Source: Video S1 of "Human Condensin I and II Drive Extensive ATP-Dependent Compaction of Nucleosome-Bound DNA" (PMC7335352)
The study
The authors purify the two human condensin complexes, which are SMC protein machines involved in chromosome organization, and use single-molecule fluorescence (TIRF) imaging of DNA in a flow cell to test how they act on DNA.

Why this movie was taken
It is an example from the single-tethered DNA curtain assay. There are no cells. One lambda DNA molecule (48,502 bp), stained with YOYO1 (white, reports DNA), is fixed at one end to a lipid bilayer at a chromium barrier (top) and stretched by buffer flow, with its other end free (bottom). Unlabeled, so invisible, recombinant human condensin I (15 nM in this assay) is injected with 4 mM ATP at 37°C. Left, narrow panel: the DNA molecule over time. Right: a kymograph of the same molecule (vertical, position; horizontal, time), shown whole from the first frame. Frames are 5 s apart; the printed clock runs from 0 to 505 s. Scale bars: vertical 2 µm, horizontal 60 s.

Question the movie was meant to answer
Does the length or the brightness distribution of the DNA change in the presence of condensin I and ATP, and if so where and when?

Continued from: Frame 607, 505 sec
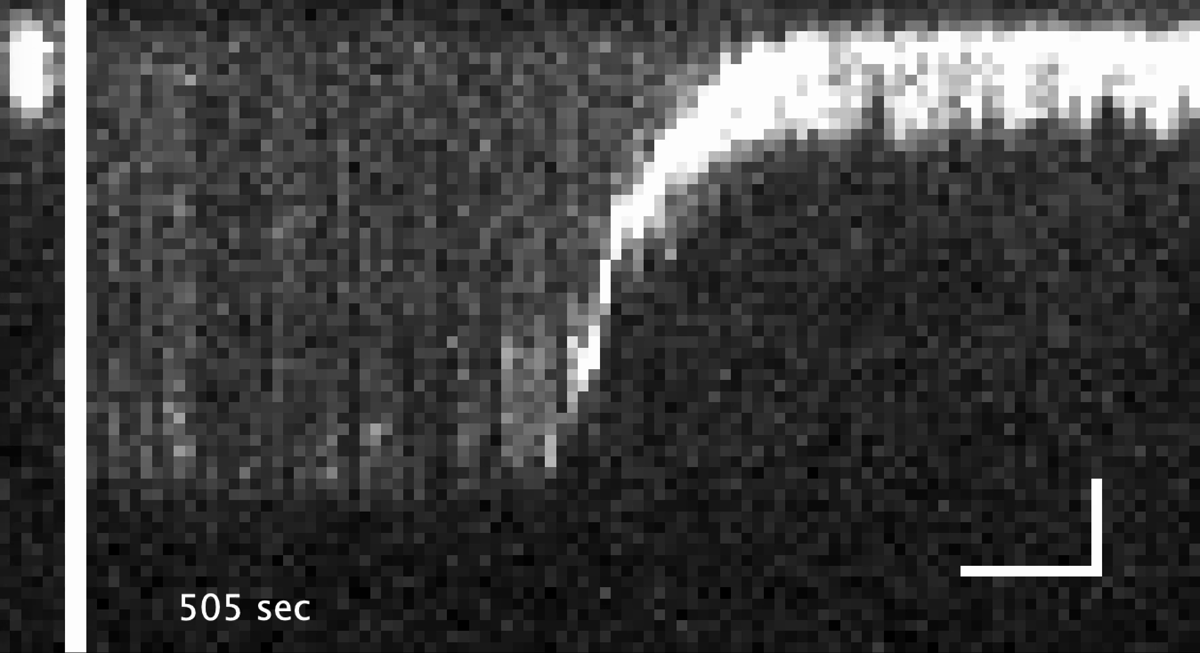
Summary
Buffer flow stretches a lambda DNA molecule anchored at one end, so its length reports how much DNA has been gathered, while YOYO1 shows where it is dense. Condensin I, present with ATP but invisible, is known from other work to extrude loops. For about 200 s the DNA stayed near 9 µm (up to 10 µm, given the scale bar's uncertainty), with repeated brief brightening, mostly near the free end. The outer part brightened more strongly from 190 s, still without shortening. At 210–215 s stain concentrated at that low-tension end and the tip began to retreat. Two dense patches merged by 225 s, and the cluster then moved toward the anchor, fastest at 230–235 s (about 1.4 kb/s at the original extension). From 245 s it slowed, and a downstream tail appeared and disappeared until about 285 s. Dense DNA nearly reached the anchor by 305 s and essentially reached it by about 330 s. The DNA then fluctuated around 2 µm until 505 s, without reopening. Condensin probably reeled DNA into loops, perhaps with several complexes; bridging remains possible.

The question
Yes, both change, and the movie answers the descriptive question clearly. The DNA still reached about 9 µm at 200–205 s, then shortened to about 5.7 µm at 235 s, 2.5 µm at 305 s and roughly 2 µm thereafter. Stain, initially faint and patchy (0 s), became concentrated at the free end (210–225 s), then in a cluster moving toward the anchor (230–280 s), and finally in one dense body beside it (305–505 s). The kymograph shows the same sequence. Brightness cannot measure DNA content: total signal had risen well above its earlier level by 200 s, before any shortening, probably because DNA lay nearer the surface, and it later saturates. The cause is answered only partly: one molecule, unlabelled protein and no control without condensin or ATP cannot establish who compacts it, or whether by looping rather than bridging. In another movie from this study, labelled condensin travels with such DNA clusters, which supports condensin's presence there.

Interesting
1. Compaction followed a long lag, then began as two patches that merged (215–225 s). Several complexes may have to accumulate, or one may load late. For yeast condensin, lags shorten with more protein and lengthen with tension [PMC5709735]. The sequence is clear; the cause is uncertain. Labelled condensin, counted by photobleaching, and a concentration series timed from measured protein arrival would distinguish these.

2. A tail repeatedly appeared downstream of the advancing cluster (245–250, 260–265 and 285 s). DNA might slip from a loop while the cluster holds, or simply unfold in flow. In the labelled-condensin movie, condensin near the anchor sits at the tether-side edge with DNA trailing downstream, so tail and plateau thread may both be loops held at their base. I am fairly sure of the tail, unsure of slippage. A label on the free DNA end, imaged faster at several flow rates, would show which DNA moves.

3. The bright, compacted body drew up and re-extended (around 360, 465, 480 and 500 s, with a similar dimming of its outer part at 410 s) but never reopened. At 360, 410 and 500 s faint stain still trailed downstream, so only at 465 s, and perhaps 480 s, did the whole body clearly shorten. It may be soft DNA held by durable linkages. I am confident in the reversals, less so in their cause. Monitoring flow, then washing out ATP or protein, adding high salt or raising flow would test whether linkages need active cycling.

